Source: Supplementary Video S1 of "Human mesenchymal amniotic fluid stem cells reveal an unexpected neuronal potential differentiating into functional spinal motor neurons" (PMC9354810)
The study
The authors put human amniotic fluid stem cells through a motor neuron differentiation protocol and test what the resulting cells can do, including when they are grown together with muscle cells.

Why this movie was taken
It is the single-culture condition, myotubes with no stem cell-derived cells added, for comparison with co-cultures. The myotubes come from the mouse C2C12 line, grown to 90% confluence and then kept in low serum (2% FBS) for 5–6 days to differentiate. One grey-scale panel with a relief-like, transmitted-light look; no fluorescent marker is visible. The long, roughly parallel or fanning cells are the culture of myotubes. The authors tracked points in such videos, in pixels over time, to measure movement. No clock or scale bar is shown, and frame interval and magnification are not stated. Many frames are repeats (about 99 distinct of 523).

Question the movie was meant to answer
How much, if at all, do myotubes cultured alone move or contract, where, and with what timing?

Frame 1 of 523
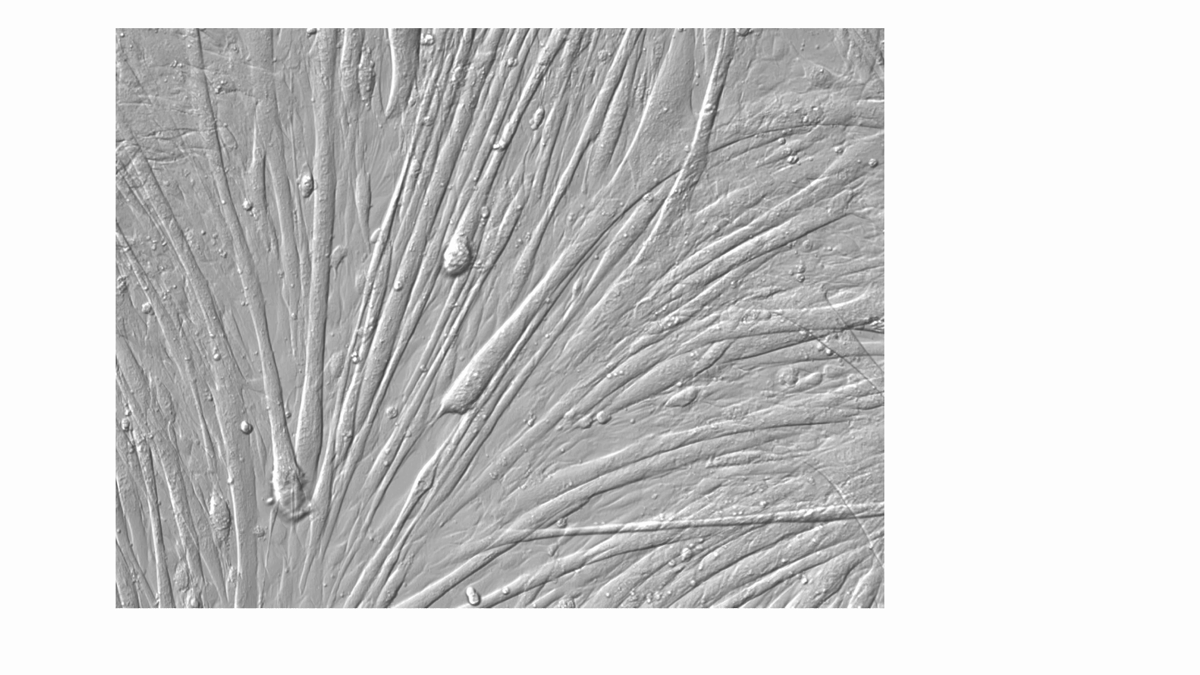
These are C2C12 myotubes, long muscle cells formed when mouse myoblasts leave the cell cycle in low serum, align and fuse. The culture looks well differentiated: smooth, elongated cells run in parallel bundles that fan out from one region, with flatter cells, probably unfused myoblasts, spread between them. One thick myotube ends in a swollen, granular tip drawn into a fine tail, which probably anchors it to the dish or to a neighbour; two other cells also have bulbous ends. Such ends could be packed with nuclei and organelles, or could be partly detached and retracted, and the relief contrast alone cannot say which.

In mature muscle, acetylcholine from a motor neuron depolarises the membrane, calcium leaves the sarcoplasmic reticulum, and myosin pulls on actin in the sarcomeres. No neuron-like cells were added here, so any twitch would have to arise within the muscle culture, for instance from spontaneous depolarisation or calcium release, which is known in some C2C12 cultures after several days of differentiation. The movie therefore sets the baseline for the co-cultures. Striations are not resolved, so sarcomere assembly cannot be judged, and a single frame cannot show whether any cell is contracting. A loosely held, tapered end is where shortening should show most readily.

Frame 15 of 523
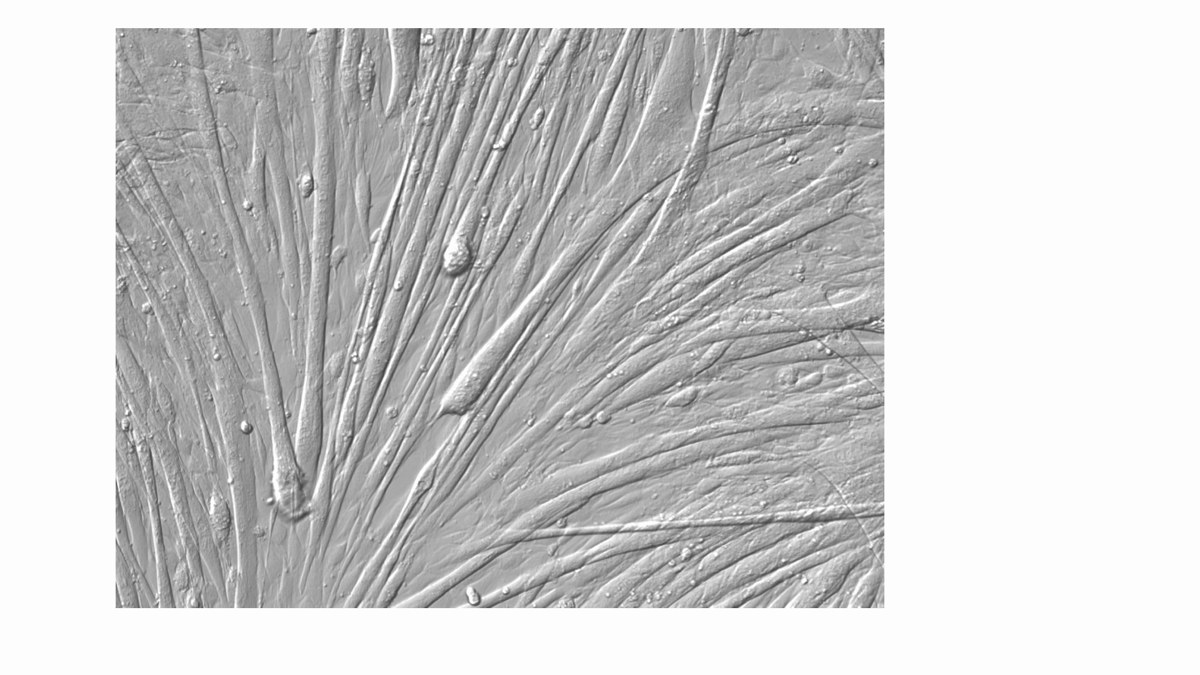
The thick myotube is easing out along its own axis. The shoulder of its swollen tip has moved toward the tail's attachment by about 3% of the tip's width, and the granules have travelled with it in an almost unchanged pattern, so the end shifts as one piece instead of reshuffling its contents. At the cell's other end, beyond the crossing with a straight myotube, its curving limb and a broad, flat limb that seems continuous with it shift slightly the opposite way. The two ends therefore move apart, which makes this a lengthening of the cell and not drift.

A cell relaxing after a shortening would do this, as its tail and adhesions pull the tip back out; slow cytoplasmic flow into the tip is an alternative, though flow should stir the granules. The other bulbous ends and the bundles away from this cell stay still. With no known frame interval the speed cannot be judged, and one direction of movement does not yet show a contraction cycle.

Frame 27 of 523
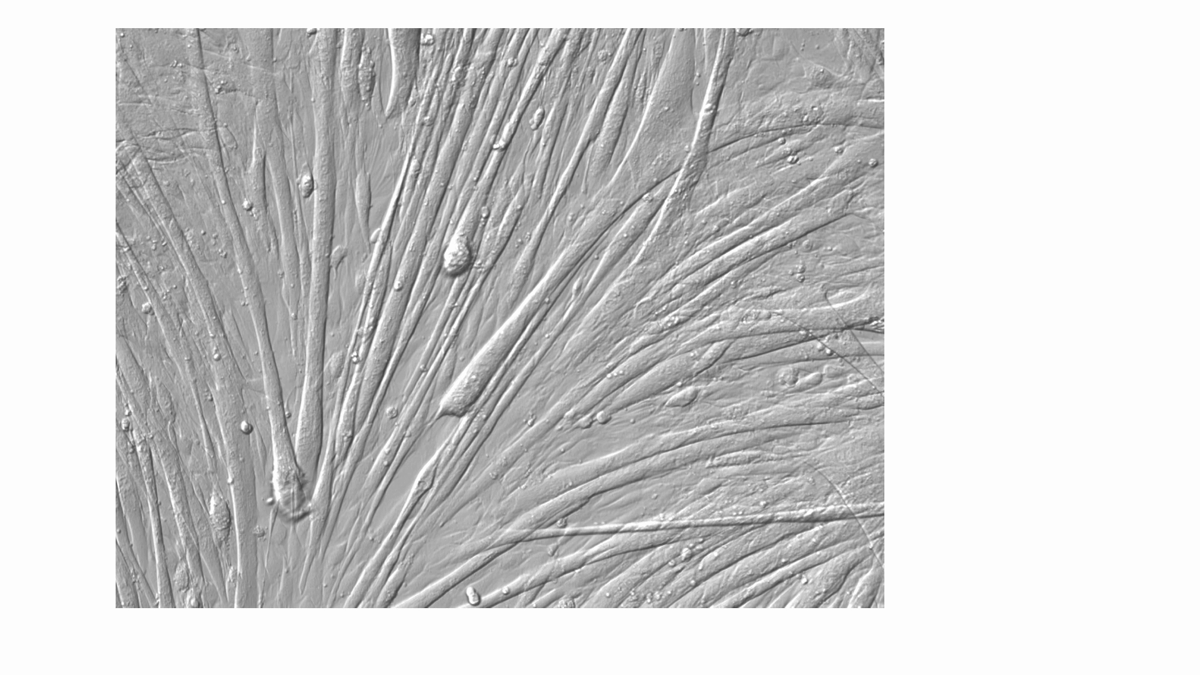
The thick myotube goes on easing out along its own axis, and this step is larger than the last. The shoulder of its swollen tip has advanced a further 5% or so of the tip's width toward the tail's attachment, carrying the granules with it as one piece. The tail, which links the moving shoulder to a place that hardly shifts, is becoming shorter.

The end is tethered but yields. A cell relaxing after a slight shortening would move this way, with the stretched tail probably recoiling like a spring and helping to draw the tip out. Cytoplasmic flow is less likely, because the granule pattern is carried along without being stirred.

The limbs at the far end keep moving slightly away from the tip, so lengthening involves most of the cell. The other bulbous ends and more distant bundles show no movement. Activity is confined to this cell and what is joined to it, and a contraction has not yet been seen.

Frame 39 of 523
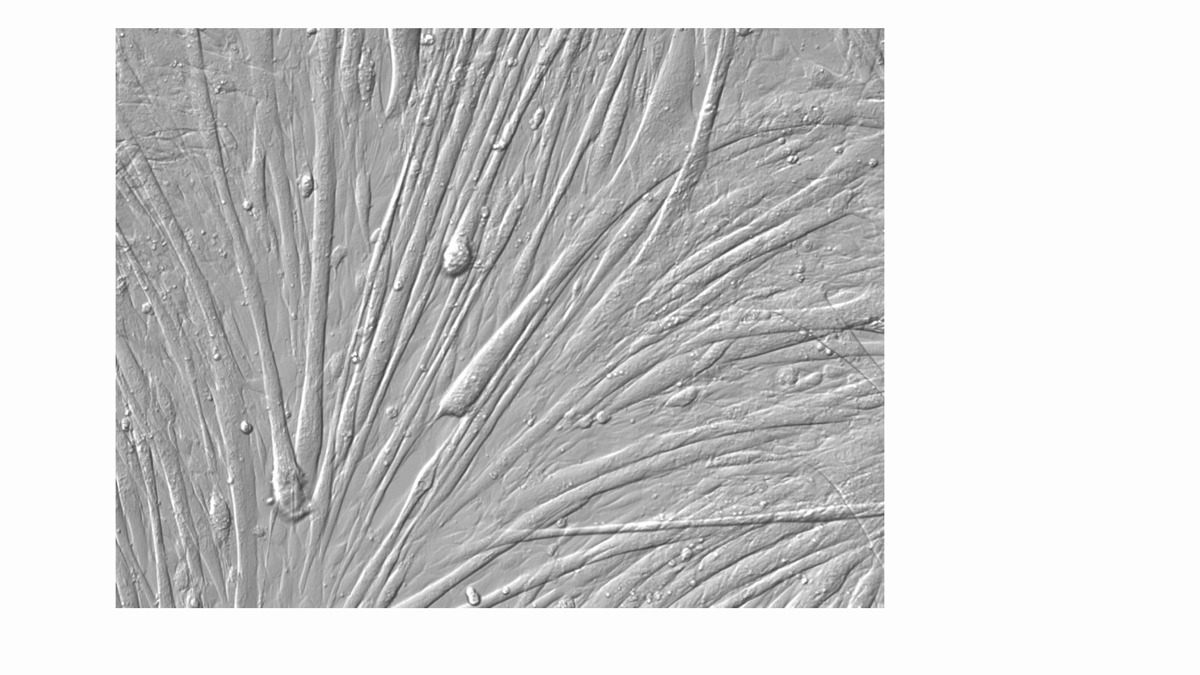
The thick myotube has almost finished easing out and is settling at its longer length. Its swollen tip creeps only a trace farther toward the tail's attachment, much less than in the previous interval, and the granules keep the same arrangement. The far limbs also slow almost to a stop.

This slowing is what an elastic recoil toward a balance point would give: as the tail shortens and myosin's pull fades, less force is left to move the cell. Steady organelle transport or cytoplasmic flow has no reason to stop here. Resting tension in the cytoskeleton, balanced by adhesions, is probably enough to hold the cell at this length, though neither force is measured.

The neighbouring myotubes, both in the steep bundles and among those curving away, neither shorten nor bend, and the other bulbous ends stay still.

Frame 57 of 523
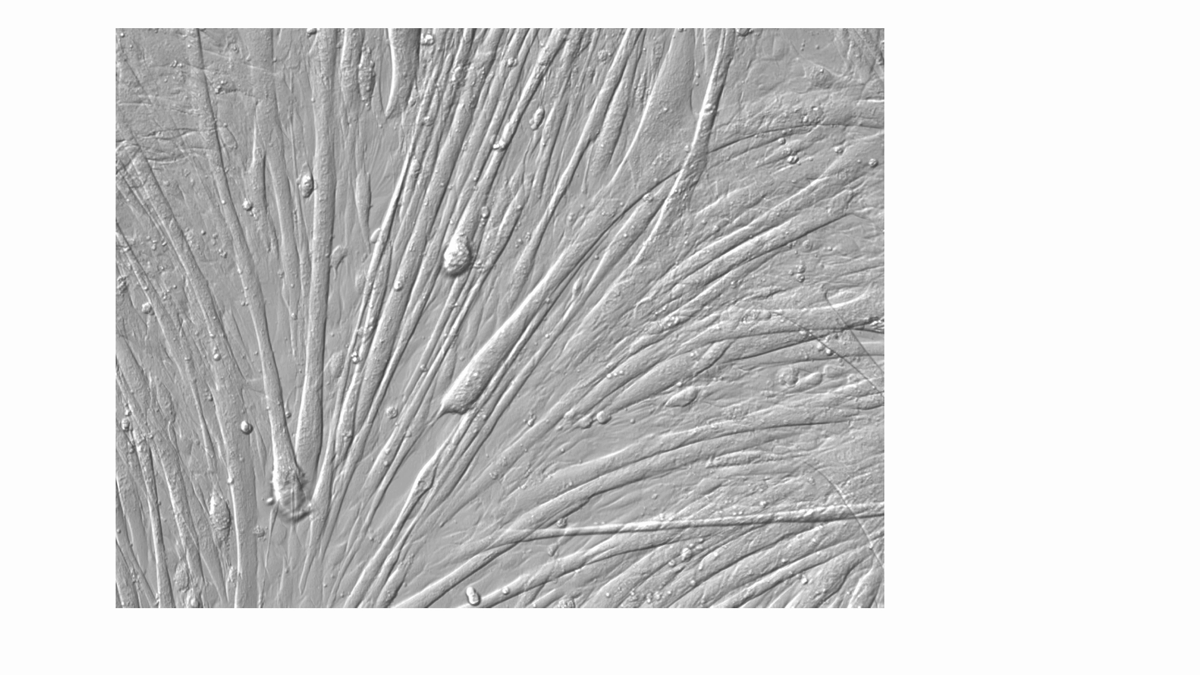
The thick myotube shortens along its own axis. The shoulder of its swollen tip is drawn back from the tail's attachment by about a tenth of the tip's width, lengthening the exposed tail. Nearly all of this happens within about two successive images, far more abruptly than the cell eased out. The granules, including a curved, rippled patch near the end, are carried back as one piece with little change in pattern. The movement fades steadily up the cell body behind the tip, so that stretch is compressed, probably where much of the pull is generated.

At the far end, the curving limb and the broad limb joined to it move toward the tip at the same time. Both ends approaching each other is true shortening, and it rules out drift, vibration or a tug from one neighbour. A fast pull and slow return fit contraction and relaxation much better than cytoplasmic flow or slow cortical tension. With no neurons added, spontaneous depolarisation or calcium release could drive myosin here, but neither is measured. One pull-back does not establish a rhythm, and the other bulbous ends stay still.

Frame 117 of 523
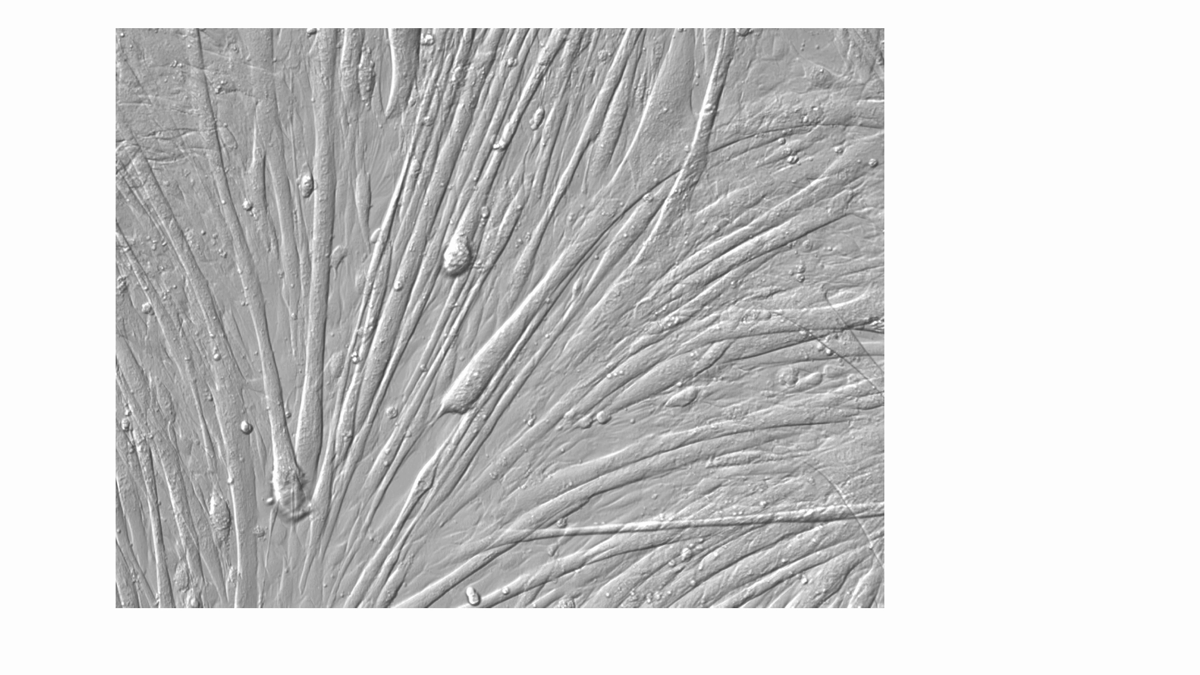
The thick myotube has relaxed and contracted again, completing a full cycle. After frame 57 it stays drawn back briefly, eases out from about frame 68, is halfway out by frame 74 and then creeps to its longer length. It pulls back once more at about frames 105–111, roughly 50 frames after the previous pull, and is drawn back at frame 117. The shoulder of the swollen tip returns to the same drawn-back position, with the same stretch of exposed tail.

The repeat, with an abrupt pull and a slower return, makes spontaneous contraction the best explanation: calcium release would let myosin pull quickly, and slower calcium removal and elastic recoil would lengthen the cell again. Calcium and voltage are not measured, and the unknown frame interval prevents a rate in seconds.

The far limbs again move toward the tip as it draws back. The bundle beneath the tail is dragged very slightly, while the other bulbous ends and distant bundles hold their places. Without added neurons, one cell is active and its neighbours are not visibly recruited.

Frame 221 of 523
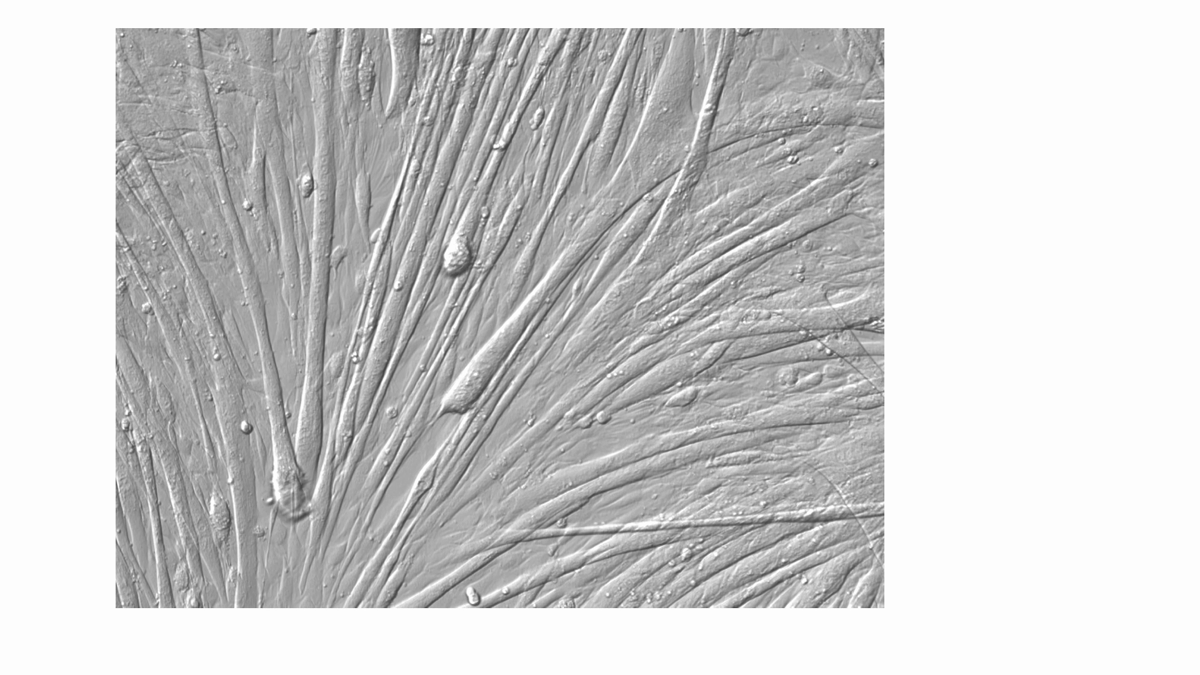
The thick myotube is beating: it completes two more cycles between these moments. It eases out by about frame 129, pulls back at 159–165, eases out again by about 183 and pulls back at 214–220, leaving it contracted at frame 221. The pulls come about 54 frames apart and are alike in size, each drawing the tip back by about a tenth of its width. The granules ride with the tip and keep their pattern.

Such even spacing points to a pacemaker within the muscle, probably cyclic membrane depolarisation or calcium release, because no neurons were added and distant cells show no matching movement. Return to the same two positions suggests that the tail and adhesions restore the length elastically after each pull. Gradual detachment or one-way flow would not do this. Calcium and voltage remain unmeasured.

The far limbs move toward the tip at every pull, so shortening spans most of the cell. The other bulbous ends and the distant bundles stay still, and the activity has not visibly recruited them.

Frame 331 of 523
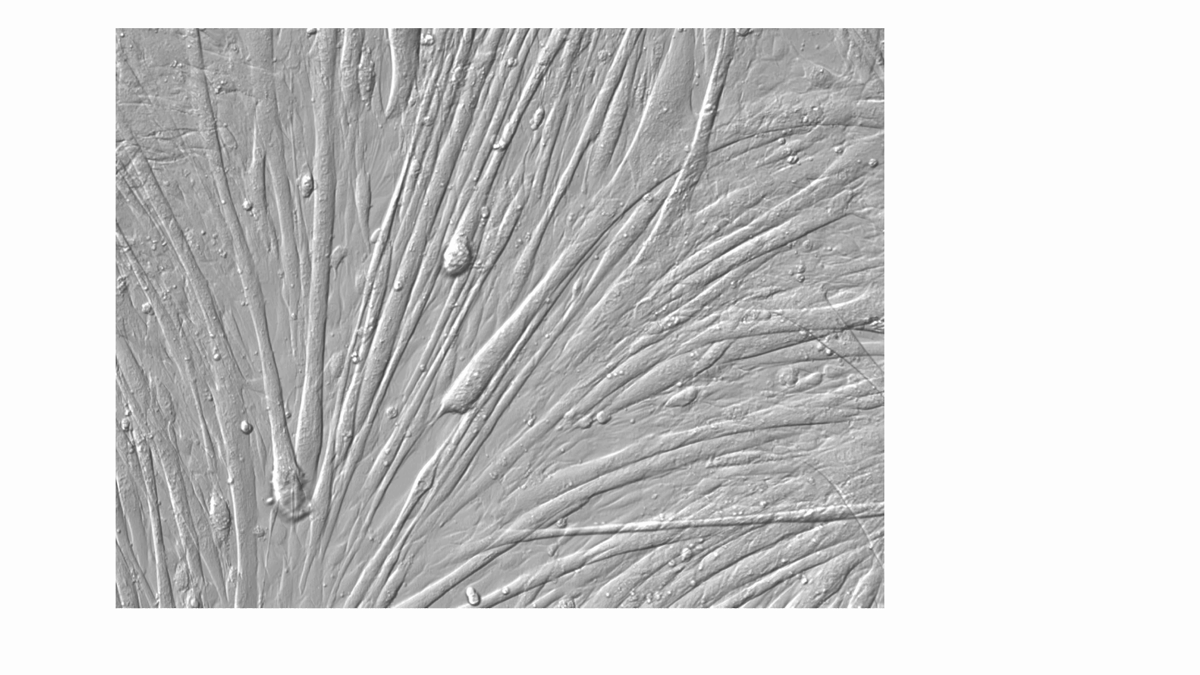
The thick myotube keeps beating at the same pace and strength. It relaxes by about frame 238, contracts at 268–274, relaxes again by about 292 and contracts at 323–329, so it is drawn back at frame 331. The pulls remain about 54 frames apart, and the tip returns to nearly the same drawn-back and eased-out positions each time. The tail and adhesions are therefore neither creeping nor tearing, and the cell relaxes fully enough between pulls to avoid contracture.

Vibration or fluid movement would be expected to rock other cells as well, and could not easily bring the two ends of one cell toward each other in step. Spontaneous contraction explains both features better. The constant amplitude also suggests that the trigger and the contractile machinery are not tiring over this stretch.

The other bulbous ends and distant bundles still show no movement locked to these beats. The baseline without neurons is a mostly quiet culture containing one rhythmically active, possibly branched cell.

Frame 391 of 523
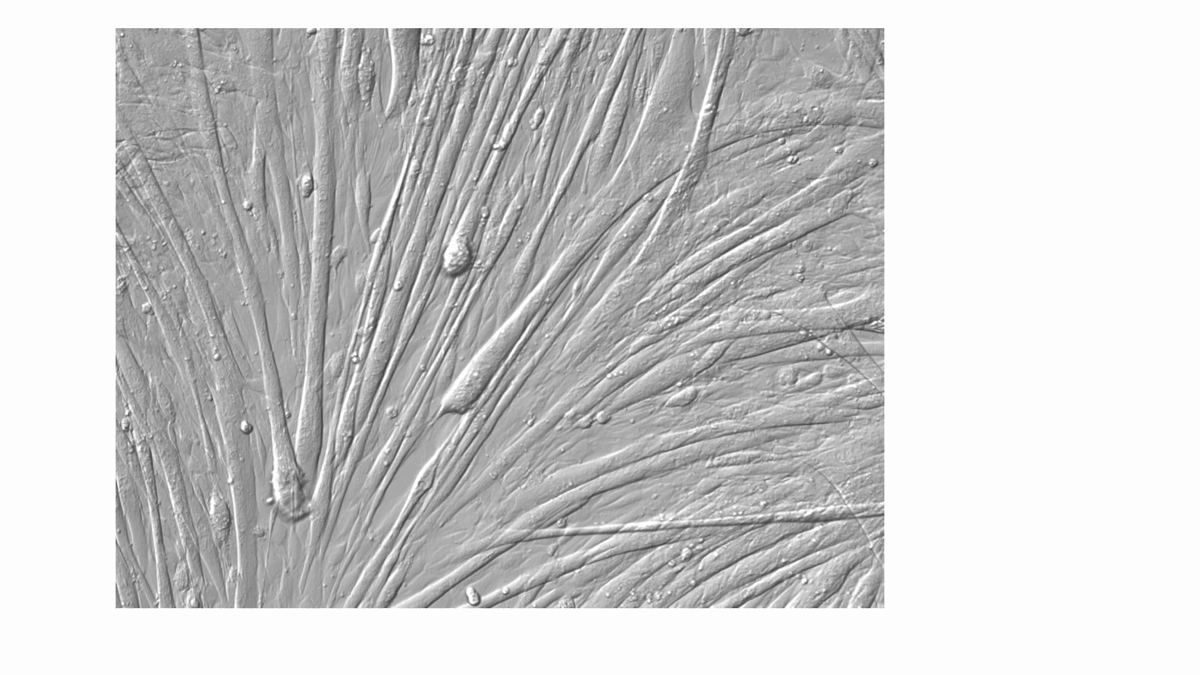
The thick myotube completes one more cycle. It eases out by about frame 347, rests near its longer length, and pulls back abruptly at about frame 377, remaining drawn back at frame 391. The interval since the last pull is about 54 frames, and the tip reaches the same drawn-back position, with its granules carried along unchanged. The beat shows no sign of fatigue, contracture or detachment.

The other bulbous ends and the fanning bundles away from this cell stay put. In other work, C2C12 myotubes rarely contract strongly without stimulation, apparently because sarcomere assembly lags in ordinary culture (PMC4650824), although some begin to contract spontaneously after longer differentiation (PMC6555731). The active cell may therefore be more mature than its neighbours. The quiet cells could instead be able to contract but lack a trigger, or be held too firmly to move, and this movie cannot separate these.

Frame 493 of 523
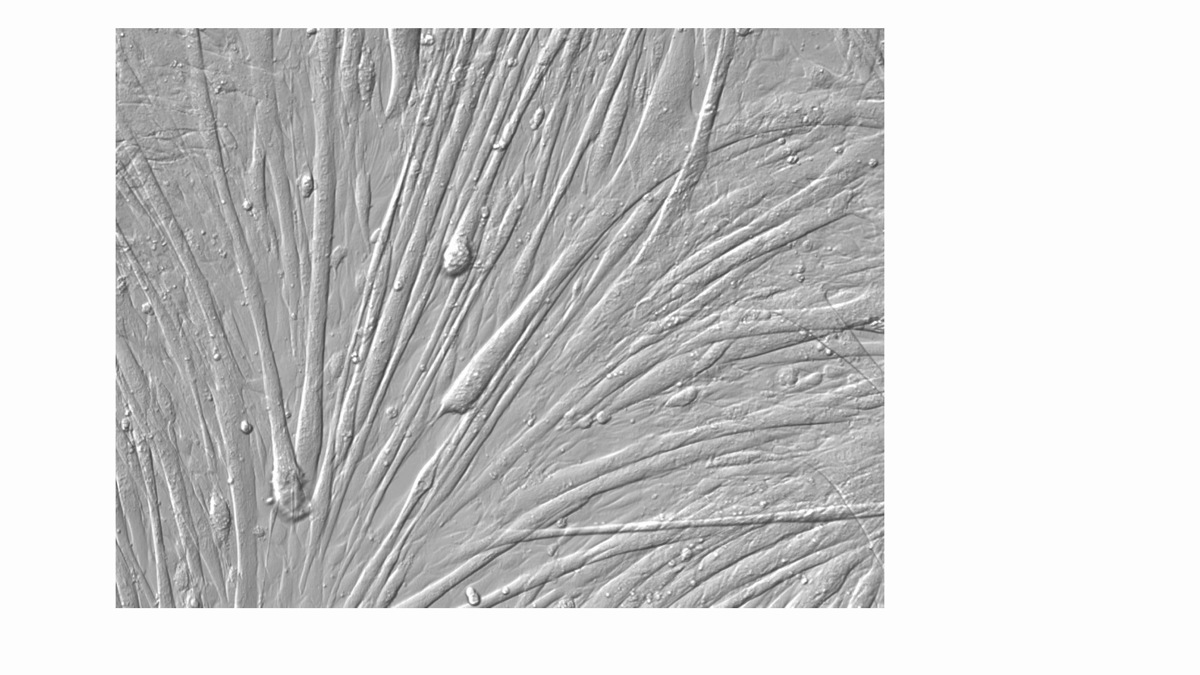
The thick myotube is still beating as the movie nears its end, with two more cycles in this stretch. It eases out by about frame 395, contracts at 426–432, relaxes by about 450 and contracts again at about 480, so it is drawn back at frame 493. The pulls are again about 50–54 frames apart, and the tip moves between nearly the same two positions, with no gradual retraction or loss of its tether.

A fast pull, a short hold and a slower return, repeated evenly, fit spontaneous contraction driven from within the muscle. The source could be an oscillating membrane potential or cyclic calcium release, and neither is visible here.

As a baseline, this culture shows regular movement in one cell, shared by its far limbs, and none that can be seen in the other bulbous ends or distant bundles. Those quiet cells may lack a trigger or mature contractile machinery. Calcium activity without movement in them cannot be excluded.

